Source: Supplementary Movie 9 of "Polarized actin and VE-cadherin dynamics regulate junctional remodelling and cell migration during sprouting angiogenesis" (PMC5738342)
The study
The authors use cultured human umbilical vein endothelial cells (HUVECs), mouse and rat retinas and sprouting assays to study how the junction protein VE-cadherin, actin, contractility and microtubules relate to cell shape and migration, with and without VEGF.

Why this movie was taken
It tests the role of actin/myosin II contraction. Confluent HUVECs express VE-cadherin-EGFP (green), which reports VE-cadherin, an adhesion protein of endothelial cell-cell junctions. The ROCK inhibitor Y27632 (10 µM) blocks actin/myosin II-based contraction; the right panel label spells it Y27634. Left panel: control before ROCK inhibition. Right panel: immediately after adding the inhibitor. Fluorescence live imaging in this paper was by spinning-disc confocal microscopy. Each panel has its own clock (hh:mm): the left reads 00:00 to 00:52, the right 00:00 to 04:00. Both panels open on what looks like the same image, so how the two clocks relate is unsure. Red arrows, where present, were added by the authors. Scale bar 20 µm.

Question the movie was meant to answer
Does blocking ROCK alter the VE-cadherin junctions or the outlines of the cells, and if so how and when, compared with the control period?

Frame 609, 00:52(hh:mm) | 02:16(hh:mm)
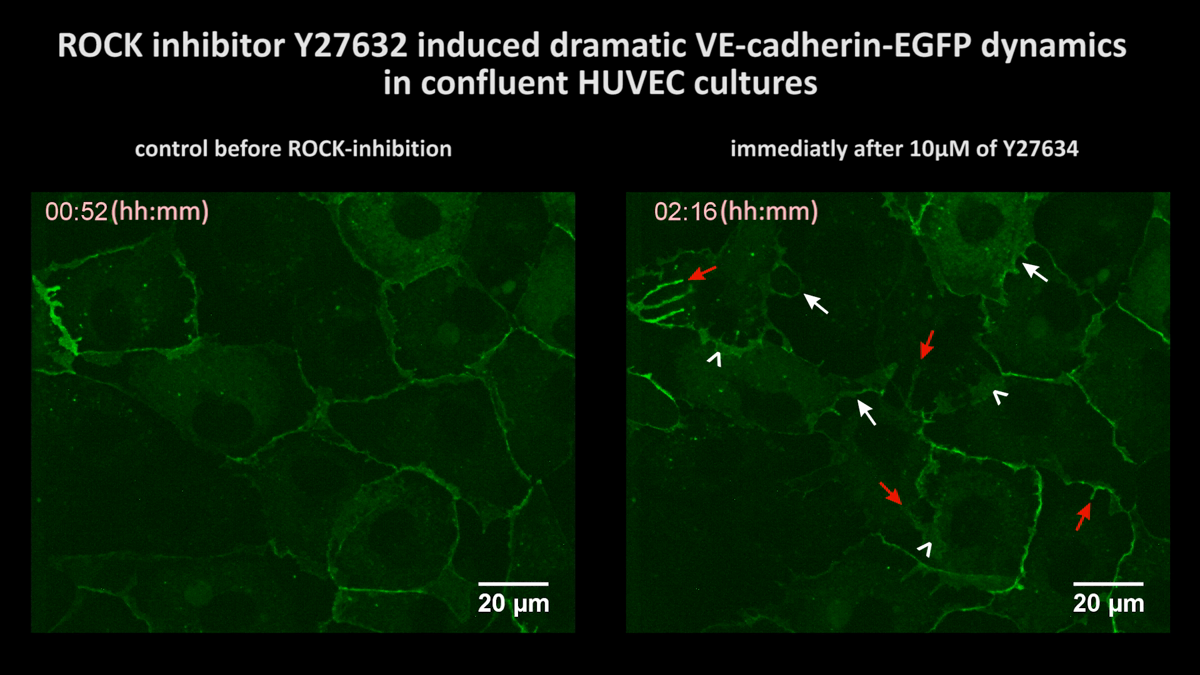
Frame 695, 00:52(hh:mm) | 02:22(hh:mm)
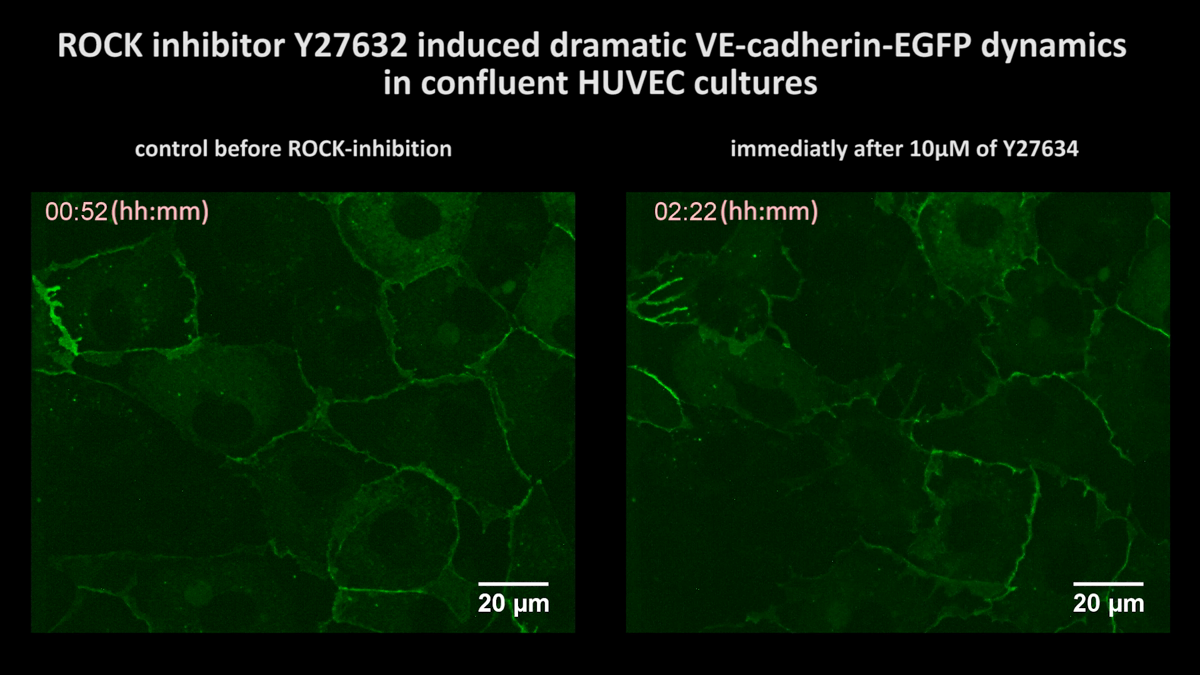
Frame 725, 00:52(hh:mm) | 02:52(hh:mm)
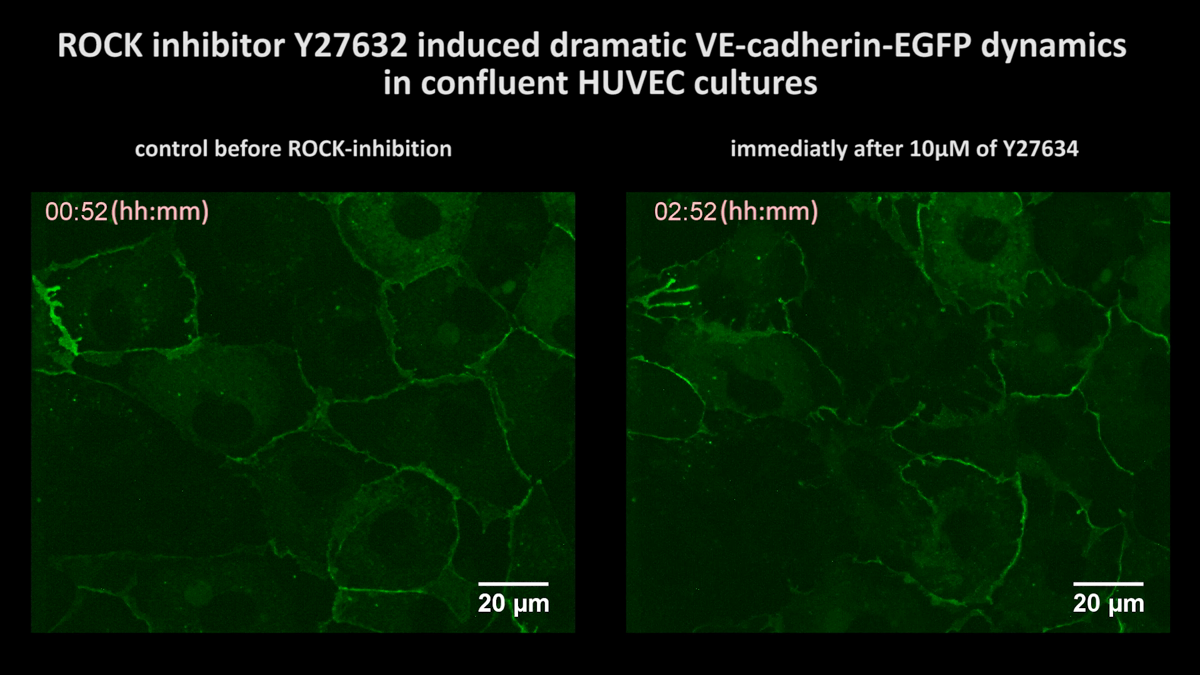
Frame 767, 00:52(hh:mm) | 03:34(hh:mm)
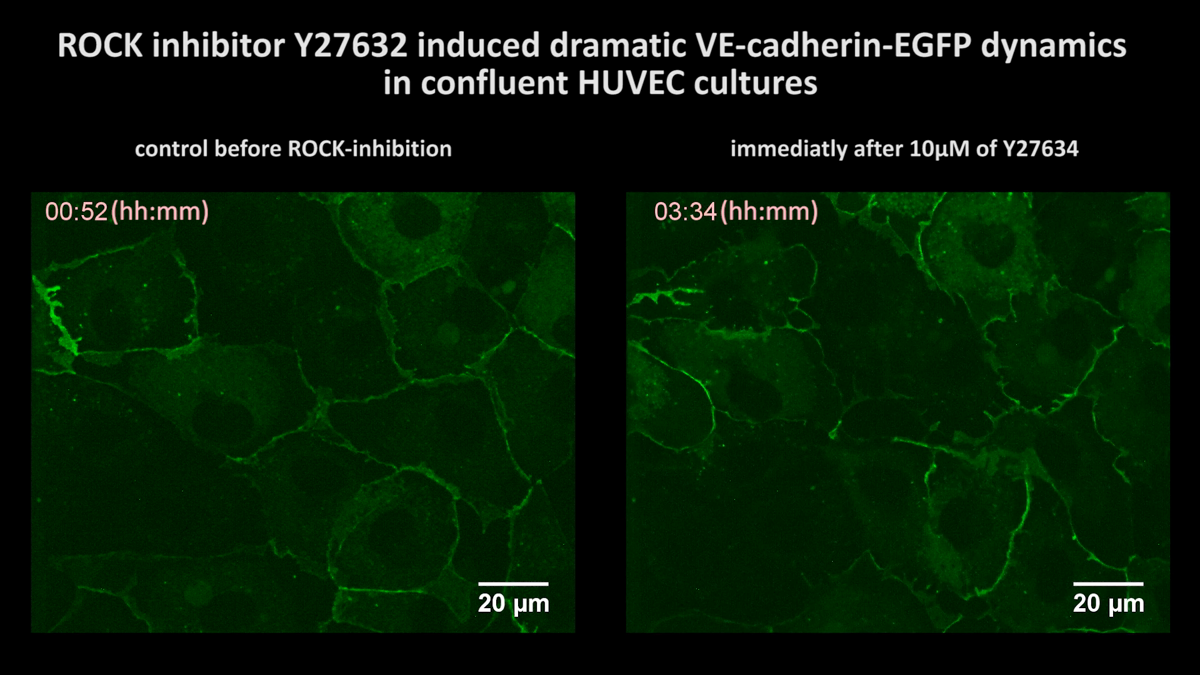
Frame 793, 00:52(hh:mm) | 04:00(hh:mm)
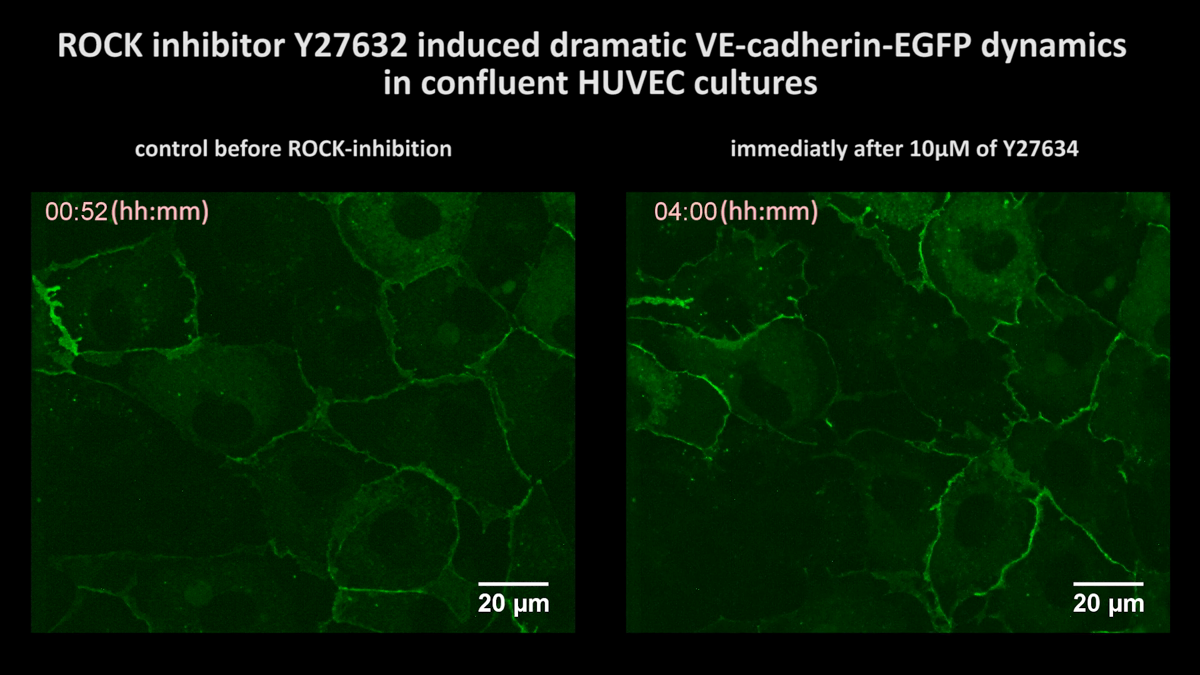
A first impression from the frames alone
Separate VE-cadherin fingers zip together from a shared stem into one rod. Seen: at 02:16 to 02:22 several roughly parallel, curved fingers project into the cell. By 02:38 to 02:52 they draw together on a common stem, by 03:20 to 03:34 they form a thick forked strand, and by 04:00 a single rod, without shortening greatly. Known: VE-cadherin can also bind in cis and in trans. Inference: neighbouring folds may adhere to each other, or the membrane between them may be withdrawn, so that slack contact is taken up sideways and not pulled back to the border. Lateral coalescence of folds is not described in the background, which only concerns contraction and junction shape. Alternatives are fingers crossing in projection or one finger outlasting the others.

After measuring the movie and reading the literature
Junction fingers merge sideways into one rod
In one contact between cells that line blood vessels, three long finger-shaped folds rich in the adhesion protein VE-cadherin joined from base to tip into one thick rod over about 100 minutes, keeping about 85% of their signal over the last 70 minutes; what pulled them together is untested.

What could not be tested comes first. The link to ROCK inhibition has no control here: 15 of 15 frames of the 'control' panel match the first 52 min of the drug panel. Nor can cause or membrane ownership be tested, as there is one label and one optical plane. All measurements come from one contact in one recording.

In that contact, the event the first reader described is real. Three long VE-cadherin fingers present at 02:16 become one thick rod by 04:00, with a short fork left at the tip. Joining runs from root to tip in 3 of 3 pairs followed. The two late forks each move about 7 um in 36-40 min; the earlier pair joined at about 01:48-01:54.

Were fingers lost or pooled? Between frames 723 and 793 the traced length halves while 85% of the summed signal remains, so signal per length rises about 1.7-fold. This speaks against fingers vanishing until one is left. Against full pooling: 15% is lost, the rod is nearer twice than three times a single finger, and column sums fall after mergers. One finger's free part also shortens to a nub. Some loss and shortening are therefore mixed in, and the mask touches the image edge.

The proposed cause, folds adhering to each other, is possible but not favoured. The gap between outer fingers near their roots falls from 8.6 to 2.9 um before it closes, and the fan narrows at other depths too. Signal then crosses the remaining gap before closure, in places as a grey sheet. I favour a narrowing neighbour plus an advancing crotch, at about 50%. A pause in narrowing while the fork still moves counts against narrowing alone. A nearby cell process also collapses from two lines to one.

By eye, similar joining occurs at two sites after VEGF in Movie 8, one with clear shortening; Movie 2 shows condensation without a clear zip. It is thus unlikely to be special to the inhibitor.

The source paper counts and measures invaginations and marks this fan, but I found no account of fingers joining. The nearest paper opened, PMC13404086, describes fingers that lengthen, shorten and internalize; sideways joining is what is left as new. The main cadherin-finger paper could not be opened. I score it a new case of a known kind. Two-colour neighbours with a membrane dye in 3D would decide.

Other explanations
1. Lateral adhesion zip (folds stick to each other): about 23%. For: steady forks at similar speed, signal largely kept. Against: gaps shrink before contact and at several columns together; if the layout is as inferred, facing membranes between two fingers belong to one cell and would need self-adhesion. Not excluded.
2. Protrusion into, or withdrawal of cytoplasm from, the space between fingers as sole driver: about 18%. For: U-shaped base and grey sheet move tipward, and move during the pause in narrowing. Against: early narrowing of the whole fan.
3. Fingers lost one by one, one surviving: about 4%. Against: whole-mask sum keeps 85%. For: 15% loss, column sums that fall after mergers, and F1's free part shortening to a nub (frames 725-743), so some loss and shortening are mixed in.
4. Overlap in projection or focus: about 5%. Against: ordered progress in 3 of 3 pairs. Single plane, so not excluded.

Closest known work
Nearest opened: PMC13404086 (passages). Same: finger-like VE-cadherin folds between endothelial cells that remodel by lengthening, shortening/compaction and internalization. Left as new: sideways joining of neighbouring fingers, root to tip, in 1 contact.
PMC6159904, Hayer 2016, engulfed cadherin fingers: tried, not in the open collection; it may describe merging, a real gap.
PMC4947187 (opened, passages): pacsin2 at focal junctions, Y-27632 lowers pacsin2-positive ones; no merging found.
PMC8110786 (opened, passages): PACSIN2 complex at asymmetric junctions; no merging found.
PMC2845098 (opened, passages): Y-27632 makes TNF-stimulated junctions more linear; opposite in sense to finger growth here.
PMC6119192 (opened, passages): in zebrafish a new junction merges with the proximal one. Same: two VE-cadherin lines become one. Differs: lamellipodium, not finger folds.
PMC7815704 (opened, passages): JAIL plaques cluster into junctions. Same: condensation. Differs: no fingers zipping.

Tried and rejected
Saturation, identical consecutive images and loss of fingers one by one do not explain it. Panel-wide junction signal rose late (199k to 343k) while the finger sum fell 15%, so bleaching does not explain that loss; I did not normalise because cells moved and entered. Component sums before frame 703 were discarded because the mask joined other junctions. Fixed-column sums were not used for conservation (biased window) but are reported because they go against it. Control panel: short fingers, no long fan and no full merger, but it duplicates the drug panel, so drug dependence was not tested. Lower border of the same cell: fingers, no clear zip.

